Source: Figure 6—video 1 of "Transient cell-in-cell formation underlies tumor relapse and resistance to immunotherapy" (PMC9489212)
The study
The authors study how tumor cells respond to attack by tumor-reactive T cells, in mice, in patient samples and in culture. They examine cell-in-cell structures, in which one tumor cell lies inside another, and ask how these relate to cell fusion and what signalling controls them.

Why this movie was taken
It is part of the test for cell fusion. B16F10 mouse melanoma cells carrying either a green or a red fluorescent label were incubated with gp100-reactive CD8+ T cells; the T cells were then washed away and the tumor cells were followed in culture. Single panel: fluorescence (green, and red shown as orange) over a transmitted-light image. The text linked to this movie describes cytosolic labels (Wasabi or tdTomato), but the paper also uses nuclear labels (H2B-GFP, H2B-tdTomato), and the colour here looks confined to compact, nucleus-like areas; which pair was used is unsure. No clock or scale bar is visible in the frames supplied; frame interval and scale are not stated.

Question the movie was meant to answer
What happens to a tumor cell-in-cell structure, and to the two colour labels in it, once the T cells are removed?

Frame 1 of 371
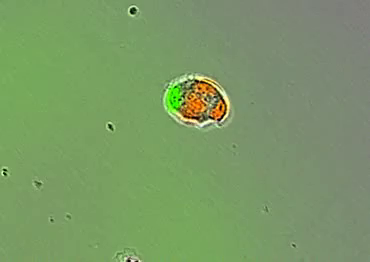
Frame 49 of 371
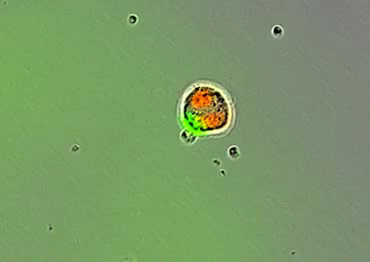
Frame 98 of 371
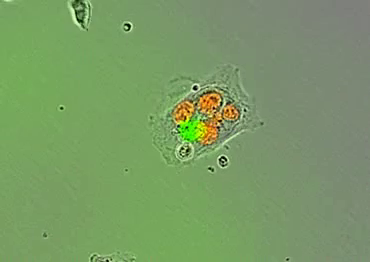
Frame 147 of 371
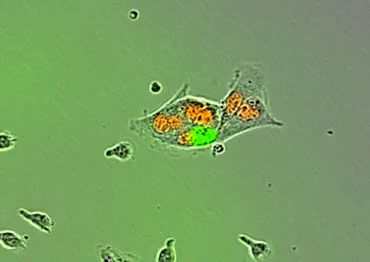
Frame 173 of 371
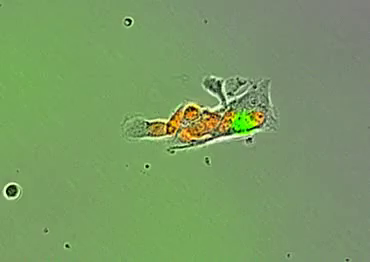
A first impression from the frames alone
The green-labelled cell may be the host and the tdTomato cells its former contents. Frames: from 1 to 74 the green signal is a crescent or cap pressed against the outer rim, with tdTomato nuclei filling the interior. As the structure flattens (84-105), the green signal becomes a rounded body, and separate tdTomato nuclei appear beside it within one broad lamella. Established: in cell-in-cell structures the host nucleus is often pushed into a peripheral crescent by the inner cell. Inference: the green cell could be the host, relieved of pressure as several tdTomato cells come out. The notes describe the crescent but leave the host unidentified. The single optical view also allows a green cell stuck to the outside of a tdTomato cluster.

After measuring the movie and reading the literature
Which melanoma cell is the host stays unproven
In one rounded cluster of melanoma cells a green nucleus starts out flattened against the rim, but a red nucleus at the opposite rim is about as flat, so nuclear shape in this movie cannot tell which cell held the others.

No test of who encloses whom could be run: this movie has no membrane marker and one widefield view, and the structure is a single one. What follows is about one cluster with one green nucleus.

The first reader proposed that a green nucleus lying as a crescent on the rim of a rounded melanoma cluster marks the host, and that the red-labelled cells were its contents. The cap is real. In 5 of 5 images at frames 1-15 it is flat (aspect 0.52-0.62), far from the centre and aligned with the rim, and stable to threshold. At 83-102, with the cluster spread, it is round, as the reader said. But it is a convex lens, not a concave crescent; it moves inward while the cluster is still compact; and its shape wavers, 0.93 at 38, 0.63 at 49, 0.90 at 83-102 and 0.64 again at 124 in the open structure. Some of this is focus and red overlap.

The cap does not single out a host. A tdTomato nucleus at the opposite rim is about as flat (0.50-0.69 in 3 of 3 frames) and as peripheral. One of three tdTomato nuclei, the central one, is round, as an inner cell would be. The controls are weak: in Figure 2 video 2 the one known host reached 0.71 and plain contact 0.76, so neither reproduces the cap. Its cause is untested.

Not every new red nucleus is a released cell: two tdTomato divisions are plain and a third probable at 102-136. The chromosome figures show the red label is on chromatin, fitting the IncuCyte methods and not the cytosolic label in the text linked to the video.

Green may still be a host for another reason. In 5 of 5 frames at 327-369 it lies between two tdTomato bodies brighter than the other resolved nuclei (150-164 against 111-140), though only one is clearly smaller. Those two stayed and are not former contents. A tdTomato host is also possible; the paper's confocal example has one, but my evidence for it here is weak, since the flat left nucleus is not consistently paler.

The paper shows this field in Figure 6-supplement 1B without naming the host, and the passages read do not discuss it. Crescent outer nuclei, release and inner division are known in entosis (PMC10907354). The cap is confirmed, the host remains unknown, and interest is low. Z-stacks with a membrane label would decide it.

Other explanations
1. Green is host to at least some tdTomato cells (about 40%). For: late in the movie green lies in one outline between two tdTomato bodies. In 5 of 5 measured frames (327-369) both are brighter than the singly resolved nuclei: 150-164 against 111-140. The left one is also smaller (144-183 px, down from 214 at frame 286). This resembles the known host of fig2-video2 before its contents shrink. Against: the right body (239-267 px) overlaps in size with other nuclei (228-425 px); overlap in projection is possible; neither body left, so they are not former contents.
2. A tdTomato cell is host or owns the first lamella (about 20%). For: a large tdTomato nucleus (314-406 px) lies flat in the broad lamella at 98-124. Against: its red signal (121-129) is not consistently lower than its neighbours' (115-157), and lamella ownership is inferred by eye.
3. Green outside, or a clump without a single host (about 40%). For: several separate outlines by 128-136. Against: one smooth phase outline at 28-65, which a tight clump could also give.
4. The cap is a focus or registration artefact (under 10%, separate from 1-3). For: red spills over the halo too. Against: the cap at frames 1-6 is sharp and coincides with a dark patch in the blue channel.

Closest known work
Nearest: PMC10907354 (opened at passages), a review: in entosis the outer cell's nucleus is crescent-shaped, 12-18% of internalised cells are released in cell lines, and some divide inside the host. Same: the first reader's criterion, plus release and division. Differs: epithelial lines, no T cells. Nothing beyond it is shown here; what is left is a caution that the criterion does not discriminate in one widefield cluster. PMC5505699 (opened at passages): mitosis-linked entosis in adherent cells, with inner and outer cells identified by colour and membrane stain; differs in showing entry and in testing identity. PMC7563411 (opening of abstract only): same crescent criterion. PMC9489212 (source, passages and figures): same structures; host not named in this movie.

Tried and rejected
Green cap as host marker: a tdTomato nucleus at the opposite rim is about as flat. My first claim that green simply rounds before the cluster enlarges: withdrawn, because aspect falls back to 0.63 at 49 and stays high only with spreading. Plain contact as a cause of the cap: only 0.76 reached, not 0.55. Paleness of the left tdTomato nucleus as evidence that it owns the lamella: not consistent. Small size of both late bodies: only the left one is clearly smaller. Green spill beyond the phase contour as proof of an outside cell: red spills too. Green threshold 50 picked up the tinted background and was discarded.

